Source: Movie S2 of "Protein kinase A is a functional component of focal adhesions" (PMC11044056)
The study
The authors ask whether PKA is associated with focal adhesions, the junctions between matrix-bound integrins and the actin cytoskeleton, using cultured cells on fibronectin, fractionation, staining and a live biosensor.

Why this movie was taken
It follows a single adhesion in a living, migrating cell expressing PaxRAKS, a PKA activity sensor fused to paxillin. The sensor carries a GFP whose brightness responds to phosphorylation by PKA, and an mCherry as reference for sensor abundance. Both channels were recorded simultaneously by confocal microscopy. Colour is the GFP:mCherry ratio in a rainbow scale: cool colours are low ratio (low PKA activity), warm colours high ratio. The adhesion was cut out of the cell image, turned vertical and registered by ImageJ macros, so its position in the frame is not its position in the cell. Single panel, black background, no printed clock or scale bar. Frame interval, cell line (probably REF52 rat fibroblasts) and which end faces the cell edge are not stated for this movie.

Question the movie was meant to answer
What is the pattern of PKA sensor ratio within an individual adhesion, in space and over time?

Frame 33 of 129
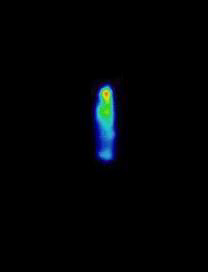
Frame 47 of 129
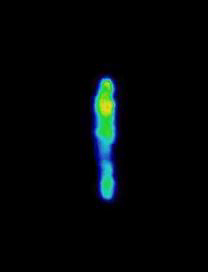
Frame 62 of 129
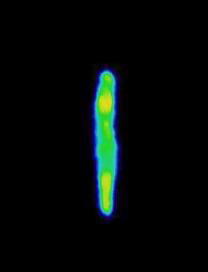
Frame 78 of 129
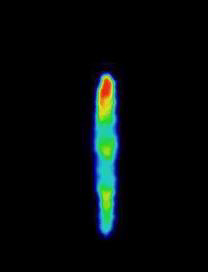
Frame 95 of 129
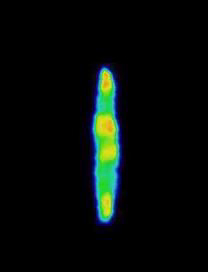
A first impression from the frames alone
The plaque's shape reverses polarity, but its PKA preference mostly does not. Seen: at frames 1 to 19 the plaque is wide at the high-ratio end and tapers to a low-ratio tail. By frames 103 to 129 the added distal segment is as wide as or wider than the original end (clear at 103, 107, 110 and 118). The strongest ratio still usually sits at the original, now narrower end (99, 103, 107, 110, 118, 129). The notes follow length but not this reversal of width. Established: a thicker plaque gives more signal over background and can look higher in ratio. Inference: if width tracks paxillin amount, the hotspot does not simply follow adhesion bulk. PKA bias may instead follow the side facing the cell edge, the age of the material, or a local anchoring protein.

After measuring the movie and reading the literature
Adhesion widens at one end, PKA stays opposite
In one growing cell-to-surface adhesion the inner end becomes the wider end while the protein kinase A sensor colour usually stays warmest at the outer end, but most other adhesions in the same cell whose width reversed did not behave this way.

A focal adhesion often elongates inward, towards the cell body. The question is whether the PKA sensor signal follows the adhesion's bulk or one of its ends.

First, the limits. This is one adhesion. The decisive tests, local mCherry with background-corrected ratio and a phospho-dead sensor mapped within adhesions, cannot be run here. The one control that could be run, other adhesions in the same cell, went mostly against a general rule: of 15 tracks in Movie S1, 6 reversed width, and the hot end stayed in 2 and flipped with the width in 4.

In this adhesion the late state is real. In all 20 distinct images from frame 100 the inner end is wider (20.6 against 16.1 pixels at half maximum), while the outer end has the higher mean ratio in 17 of 20. Thresholds do not change this. The hottest point is in the outer third in 15 of 20. In S1 the same adhesion is hotter at its outer end in 19 of 20 late images, though wider there in 1.

The starting contrast was overstated. Much of the early taper is colour: at half maximum the ends are 13.6 and 13.0 pixels. The outer end never thins; the inner thickens. Nor does the bias simply persist: the outer end stays near 0.7 of the colour scale while the inner doubles from 0.30 to 0.60, so the difference falls about fourfold, and inner width and ratio rise together over the movie.

'Original end' should read 'outer end'. In the lab frame the outer tip retreats until the adhesion has left its starting footprint, and the hotspot moves with it. This rejects a fixed substrate site, but not a plaque sliding with its old material.

In other S1 adhesions the wider end is usually hotter (76%, rho 0.68). With smooth colour fall-off at edges, density or background may leak into the displayed ratio. A blur model predicts the opposite late bias, but weakly. Published work finds paxillin even along adhesions, so a dense outer tip is possible but undemonstrated. This adhesion's late state is within the ordinary spread (87th percentile), and outer-hot is the majority state in only 8 of 13 oriented tracks.

The paper already reports distal peaks in 60.5% and plots the lasting outer band and inner warming of this adhesion. What remains is small: in one adhesion, local width does not predict the hot end late in growth. Cause is untested.

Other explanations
1. Sensor density or background leaking into the ratio (about 35%). For: colour falls smoothly to the floor at edges; in other S1 adhesions the wider end is hotter in 76% of measurements, rho 0.68; 4/6 hot ends flip with width. Paxillin could be denser at this narrow outer tip. Against: late frames of this adhesion oppose the width coupling; a uniform-ratio blur model makes the wide end slightly hotter, though by only 0.01-0.03; the paper's phospho-dead sensor fluctuates less, but is not mapped within adhesions in what I read.
2. Age of material (about 15%). For: the bias began there and newer material warms later. Against a fixed site: the starting footprint is vacated. Sliding of the plaque is not excluded; a neighbour shifted about 4.6 px inward.
3. Merging of a second structure or tracking/threshold artefact (about 5%). Against: seen unregistered in S1; widening at five thresholds.
4. Local anchoring protein: not testable here.

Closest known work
Nearest: PMC11044056 (opened, source): same sensor and adhesion, distal peak bias, kymograph of persistence and catch-up. Left as new: only that in this one adhesion the inner end becomes the wider end while the outer stays hotter.
PMC6639384 (opened, passages): paxillin evenly distributed along adhesions, stably bound fraction in the proximal half in 69%; end-to-end polarity, no PKA sensor.
PMC7841166 (opened, passages): paxillin protrudes at the edge-facing head, vinculin/zyxin/VASP at the tail; small apparent GFP/mCherry end offsets in controls; no PKA.
PMC4935953 (opened, passages): Src and FAK FRET sensors coupled to single-adhesion assembly; no PKA or distal match in my word search.
PMC12013189 (opened, no match for end-position words). Other hits seen as abstracts only.

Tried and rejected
Duplicate frames inflating counts: removed. Threshold creating the late width difference: rejected. Decoding: hue-only decode gives top hotter in 18/20 late images. Blur/background: simulated, wrong direction, very small effect. Hotspot fixed on the substrate: rejected in the lab frame. General rule that the hot end survives width reversal: tested in other adhesions and not supported, 2/6. Unusual adhesion: late departure from the width-ratio line is at the 87th percentile of other measurements, and 17% of them are also inner-wider/outer-hotter, in 9/13 oriented tracks at least once but as the majority state in 1/13. Whole-field drift up to 1 px, though one neighbour shifted 4.6 px.

